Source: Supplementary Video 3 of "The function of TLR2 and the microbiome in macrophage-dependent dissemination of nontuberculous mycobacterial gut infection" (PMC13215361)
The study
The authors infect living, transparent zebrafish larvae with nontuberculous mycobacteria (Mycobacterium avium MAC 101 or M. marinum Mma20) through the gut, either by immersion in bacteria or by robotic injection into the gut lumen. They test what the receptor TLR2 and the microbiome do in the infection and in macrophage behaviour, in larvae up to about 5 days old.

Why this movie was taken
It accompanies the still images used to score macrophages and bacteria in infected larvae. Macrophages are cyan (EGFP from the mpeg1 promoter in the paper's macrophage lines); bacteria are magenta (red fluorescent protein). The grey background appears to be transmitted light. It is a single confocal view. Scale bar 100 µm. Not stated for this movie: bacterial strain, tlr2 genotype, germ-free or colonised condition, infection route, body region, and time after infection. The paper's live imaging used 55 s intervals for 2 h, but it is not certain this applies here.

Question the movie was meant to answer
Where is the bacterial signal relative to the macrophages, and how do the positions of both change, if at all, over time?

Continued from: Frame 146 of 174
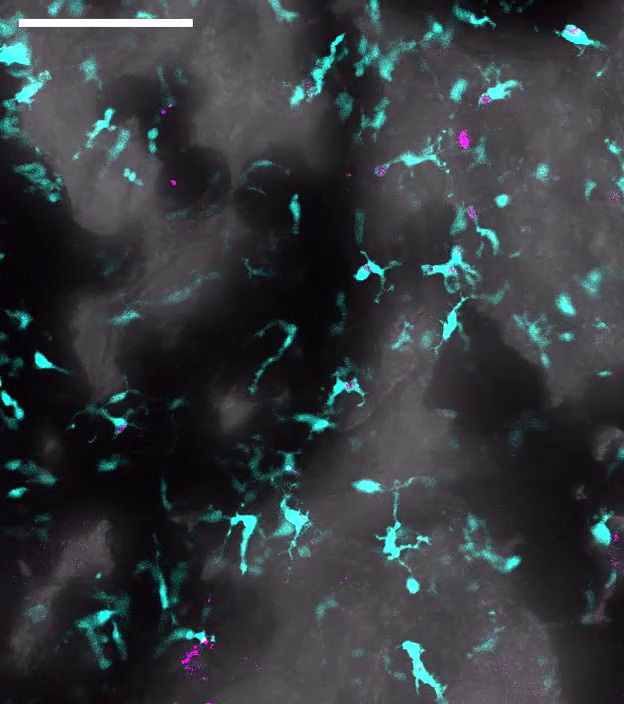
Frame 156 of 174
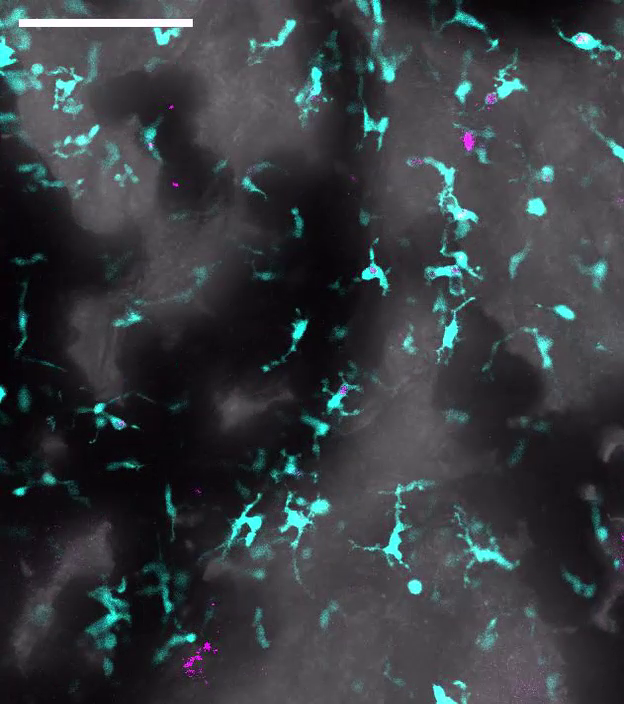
Bacteria now appear to be dragged by a moving macrophage. The cell with a spot at its arm tip sends a long, curved process away from the large mass toward a bacteria-bearing neighbour. The process thickens, the cell's bulk shifts along it, and the old arm thins as its tip follows by almost 20 µm. The spot moves steadily with that tip while the large mass shifts only about 3 µm, so drift cannot explain it. This favours internal cargo at the rear, probably pulled in by actomyosin contraction, although firmly attached bacteria would move similarly.

The two cells meet, and a process of the two-spot macrophage outline below reaches toward them, forming a chain. It could be early clustering of infected cells or a passing contact.

At the speckled cluster, the macrophage withdraws from the edge, leaving the bacteria outside. A long macrophage nearer the midline than the earlier hook-shaped one, itself bent into a hook, gathers signal into a body at one end as its tail thins, while the rod-shaped cell at the bottom crawls largely out of view. The star-shaped cell loses its contact with the rounded cell.

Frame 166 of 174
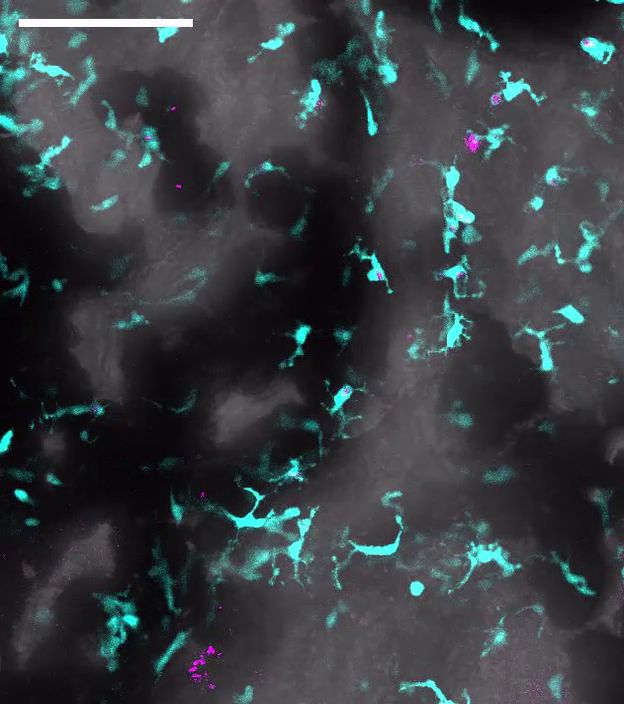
Macrophages are renewing contact with the large bacterial mass while the infected-cell chain breaks and reorganises. Faint macrophage signal flanking the mass resolves into a branched cell whose arms meet its edge. The mass looks rounder, with slight overlap by the end, so contact or partial uptake is possible, but focus also varies.

The dragged spot has stopped: the macrophage's bulk draws away while the spot stays behind on a faint thread. This weakens my case for cargo pulled by retraction, though a stalled rear attachment would fit. Below, a macrophage parts from the two-spot outline and joins the column above. It shows a bacterial spot of its own as it thins, while both spots stay with the outline, so one contact between bacteria-bearing cells is swapped for another and neither proves stable.

On the opposite flank, a bacteria-bearing macrophage stretches into a rod, and its spot moves about 15 µm with it, against local drift; internal cargo is likely.

The star-shaped cell on the pale lower-central tissue pours its body along a former side arm, turning from upright to crescent-shaped, probably as one front becomes dominant. The speckled cluster shifts about 3 µm, consistent with drift, and remains uncovered.

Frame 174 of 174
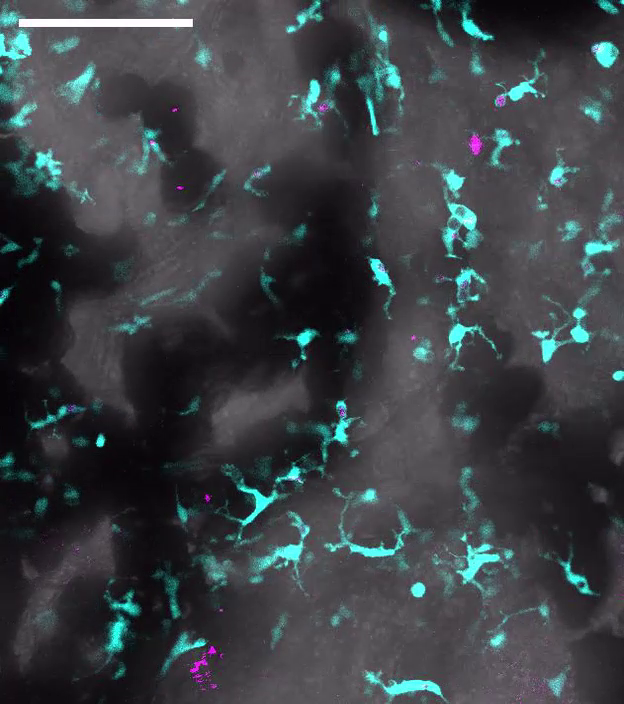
Macrophages are ending the movie as they began: highly mobile around bacterial deposits that mostly stay put. From the overlapping cells beside the crescent-shaped macrophage (the former star-shaped cell), one with no obvious bacteria emerges, rounds up and crawls roughly 50 µm within a few frames, then stretches into a spindle and contracts. The crescent cell meanwhile raises a new arm toward it, probably brief contact. The cell at the bottom margin pushes back into view, so its departure was reversible.

A central bacteria-bearing macrophage shifts its bulk downward, and its bacteria follow by about 12 µm while a nearby lone spot moves only about 2 µm, favouring internal cargo. In contrast, the macrophage touching the large mass withdraws, leaving it exposed, so partial uptake is again unsupported. At the speckled cluster, a rod-shaped neighbour spreads an arm onto one edge, but most bacteria remain outside.

Small loads therefore travel with macrophages, while larger deposits outlast repeated contacts without visible clearance; the movie cannot say whether TLR2 influences either.

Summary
Macrophages patrol larval tissue by alternating branched, probably actin-driven probing with bouts of crawling, and some carry bacteria. Times are frame numbers because the interval is not stated. At frame 1, small bacterial spots lie within a minority of macrophages, while a larger patch has none clearly around it. Seemingly bacteria-free cells crawl rapidly at frames 27–39, 96–109 and 167–173, whereas others mostly remodel in place. Macrophages repeatedly touch the large mass. Signal covering most of it at about frames 76–102 resembled engulfment, but the mass is partly exposed by frame 109 and fully by 135 and 174. A small spot beside the speckled cluster is likewise covered at frames 35–45 and uncovered again by 47–57; the cluster itself stays mostly outside macrophages. Some small spots follow macrophages against local drift (frames 121, 146, 166 and 174), favouring internal cargo.

My notes said deposits "hold their places". Across the whole movie, the large mass and speckled cluster each shift roughly 50 µm, so they are stationary only relative to nearby tissue. The cluster's signal rises, falls and rises again severalfold, so changing focus, rather than growth, can explain its brightening. No killing, bacterial growth or TLR2 effect is shown.

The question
Partly answered. Bacterial signal occurs both within macrophage outlines, as small spots in a minority of cells (frames 1, 31, 135 and 174), and outside them, as the large mass, speckled cluster and lone spots. Macrophages change position and contacts throughout. Small associated spots sometimes move 5–15 µm with their cells; one at an arm tip moved almost 20 µm and was then left behind (frames 146–166). The large mass persists through contact (frame 84) and exposure (frames 135 and 174), moving mainly with tissue. That drift is uneven: the mass shifts about 50 µm, a lone upper spot about 20 µm. A single confocal view with changing focus cannot prove internalisation, and bacteria outside labelled macrophages may be inside unlabelled cells.

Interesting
First, the large deposit outlasts repeated macrophage contacts. It may be too large to engulf, or already inside an unlabelled cell such as a neutrophil or epithelial cell. It could also sit in a macrophage that has lost its label, since mpeg1 reporters can fade strongly in M. marinum-infected macrophages by about three days (PMC4596833). Strain matters too: after bloodstream infection, M. avium was almost always inside macrophages, whereas some M. marinum was not (PMC9890051). Persistence is well supported; the cause is not. Z-stacks with membrane, neutrophil and epithelial markers and a macrophage reporter stable in infection, such as mfap4 (PMC4596833), would separate these.

Second, macrophages without visible bacteria switch from probing to crawling up to 50 µm within a few frames, and fronts can advance, draw back and advance again (the hook-shaped cell, frames 88–121). Brief local cues or intrinsic polarity cycles could cause this. I am fairly confident of the switching, but not its trigger. Drift-corrected tracking with an F-actin reporter, in infected and uninfected larvae of both tlr2 genotypes, would test it.

Third, several macrophages, some bearing bacteria, form a column below the mass late on (frames 156–174). This could be early granuloma-like recruitment or shared tissue architecture. Confidence is low, since by frame 166 one bacteria-bearing cell had left its neighbour below and joined those above. Longer volumetric imaging with vessel and tissue-boundary markers, including uninfected controls, would distinguish them.

